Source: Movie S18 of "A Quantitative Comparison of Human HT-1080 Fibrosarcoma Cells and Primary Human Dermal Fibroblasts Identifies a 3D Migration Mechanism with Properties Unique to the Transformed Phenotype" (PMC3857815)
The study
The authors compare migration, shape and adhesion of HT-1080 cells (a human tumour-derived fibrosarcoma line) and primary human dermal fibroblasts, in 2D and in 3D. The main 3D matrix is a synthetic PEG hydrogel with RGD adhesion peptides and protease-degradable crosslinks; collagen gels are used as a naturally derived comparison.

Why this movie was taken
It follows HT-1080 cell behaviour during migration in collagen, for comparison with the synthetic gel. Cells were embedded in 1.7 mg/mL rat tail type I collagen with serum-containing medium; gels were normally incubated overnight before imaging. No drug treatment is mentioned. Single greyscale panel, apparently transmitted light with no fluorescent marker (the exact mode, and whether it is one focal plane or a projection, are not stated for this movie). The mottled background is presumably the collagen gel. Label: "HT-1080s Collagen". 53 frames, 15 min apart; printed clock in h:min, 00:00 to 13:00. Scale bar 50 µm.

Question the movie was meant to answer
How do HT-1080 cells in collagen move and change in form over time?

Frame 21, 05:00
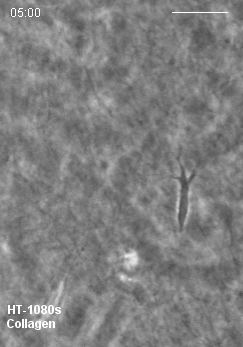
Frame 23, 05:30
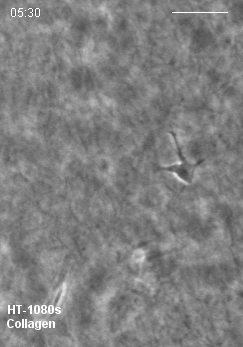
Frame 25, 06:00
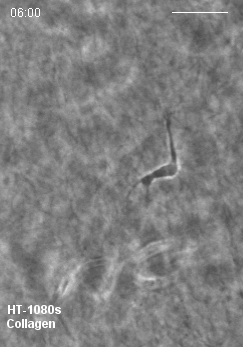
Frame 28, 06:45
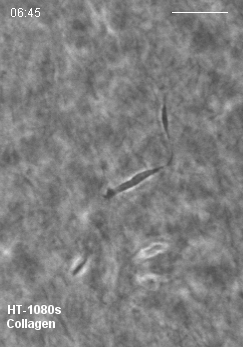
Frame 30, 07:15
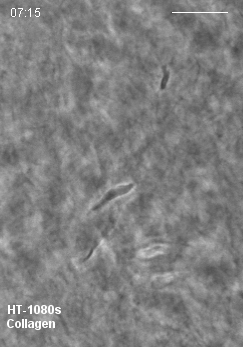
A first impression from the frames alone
One cell line of descent splits into motile bodies twice in about five hours without rounding up. In the frames, an arm formed from 05:00 pinches off by 06:45. The remaining body then splits along both front arms between 11:15 and 11:30. No mitotic rounding comes before either event, whereas the third cell was compact from 03:30 before dividing at 03:45-04:00. The first product is thin and probably anucleate. The second split is nearly equal. The background notes report similar splitting in the PEG gel, so the process is not special to synthetic matrix. Its recurrence in one cell is the unusual part. The cell may be predisposed to fission by large size, two nuclei or very firm adhesion (inference).

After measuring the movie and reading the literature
A migrating tumour cell tears apart twice
One fibrosarcoma cell crawling through collagen tears apart at its competing arms twice in about five hours without first rounding up for division, a kind of break-up that the source paper already reports, although its figure for this movie shows only the second tear.

Both splits are real, in 1 cell of 1 movie. What causes them, and whether this cell was predisposed, cannot be tested here: there is no nuclear label, no force or adhesion measurement, and too few cells to ask whether splits cluster.

The cell is born in a division in the first half hour and stays bridged to its sister until about 02:45. At 05:00 it sends out three arms. The upward arm is still joined at 06:15, is a separate spindle by 06:30-06:45, and shows no link distinguishable from background at 07:00. My tether measurement misses a faint thread visible by eye at 06:30-06:45, so the exact moment is uncertain. The fragment, roughly a third to a half of the remaining body's estimated volume, crawls off and leaves the field at about 09:00. The body passes a neighbour between 07:15 and 08:45; by eye the two stay distinct in every frame. At 10:15 it forks again, becomes a U, and parts between 11:15 and 11:30 into two nearly equal pieces. Neither split follows rounding, unlike the third cell's division.

The description needs one correction. After split 2 the right piece moves 85 um in 1.5 h, but the left rounds and moves only 16 um. In the DAPI-stained gel example the rounder piece held the nucleus and the traveller had none; that the same holds here is analogy only.

The best reading is tearing of an interphase cell by its own competing arms. Near-equal halves at split 2 leave room for fission of a binucleate cell, and stained collagen gels contain some bodies with two adjacent nuclei, so I keep that at about 12%.

Recurrence speaks only for this cell. Clear double splitting appears in 0 of 5 other movies; single splitting in 1 of 5 (S17), with a doubtful earlier loss. The other collagen movie shows forks without splits, S19 shows an arm drawn back, and S4 and S15 could not be scored. At the paper's PEG rate, chance would give two events in 13 h in about 0.2-2% of cells, and this movie was chosen for splitting. That rate may not apply to collagen.

The source caption and text report the splitting and the absence of rounding, Figure S11H shows the second event, and the authors allow other abnormal division. Figures 9, 5 and S2 add no fission in collagen. Repeated rupture of one cell is published for perturbed dendritic cells. What remains new is one unremarked earlier split in the same cell.

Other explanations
1. Ordinary mitosis at split 2: about 3%. For: near-equal halves. Against: forked shape, no rounding, about 11 h after birth. A nuclear label is missing.
2. Amitotic fission of a binucleate cell, a nucleus in each half: about 12% for split 2. For: near-equal halves; authors leave open other abnormal division; Figure S2 shows some HT-1080 bodies in collagen with two adjacent nuclei, though these may be touching cells. Against: the cell came from a division at the movie's start and had already lost a fragment. Not testable here.
3. Two overlapping cells separating: about 3%. Against: one continuous body through each fork; neighbour followed separately.
4. Surviving tether out of focus: about 5% for split 1 at 06:45, about 1% later.
5. Identity swap at 07:15-08:45, so the splits belong to two cells: about 5%. Shapes and positions are continuous frame to frame, by eye only.
6. The rounded left piece is dying: not excluded; it is smooth and bright-rimmed to 13:00, the end.

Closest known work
Nearest: PMC3857815 (source, opened): same movie, same process, second event figured. Left as new: only that the same cell split once before, and that one second product stops.
PMC7265309 (Kopf et al. 2020, opened): dendritic cells with competing protrusions rupture into motile pieces in collagen and path-choice devices after microtubule or Lfc loss; Fig. 6d marks 'multiple rupturing events of an individual cell'. Same: competing arms, motile pieces, repeated rupture in one cell. Differs: leukocytes; in the device videos ruptures were seen only in drug-treated or knockout cells.
PMC2645504 (Nishimura et al. 2009, opened): cytofission model; cites large multinucleate cells torn by several leading edges, uncoupled from the cell cycle. Differs: model, Dictyostelium.
Yount et al. 2007 (glioma IMMPs in collagen): not opened; known only through the source's citation (search in a check did not find it).

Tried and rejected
Automatic dark-pixel areas: broke arms into pieces, rejected. Path-darkness tether test: detects the 06:15 junction and the 11:15 bridge, but misses the faint thread seen by eye at 06:30-06:45, so it cannot exclude very thin tethers then. Search for a second double event: only a doubtful one in S17; none clear in S9 or S19; S4 and S15 not scorable. Fibroblast comparison: attempted in S4, not scorable. Test of clustering among cells: cannot be run, too few trackable cells. Literature searches gave no closer paper than those listed.

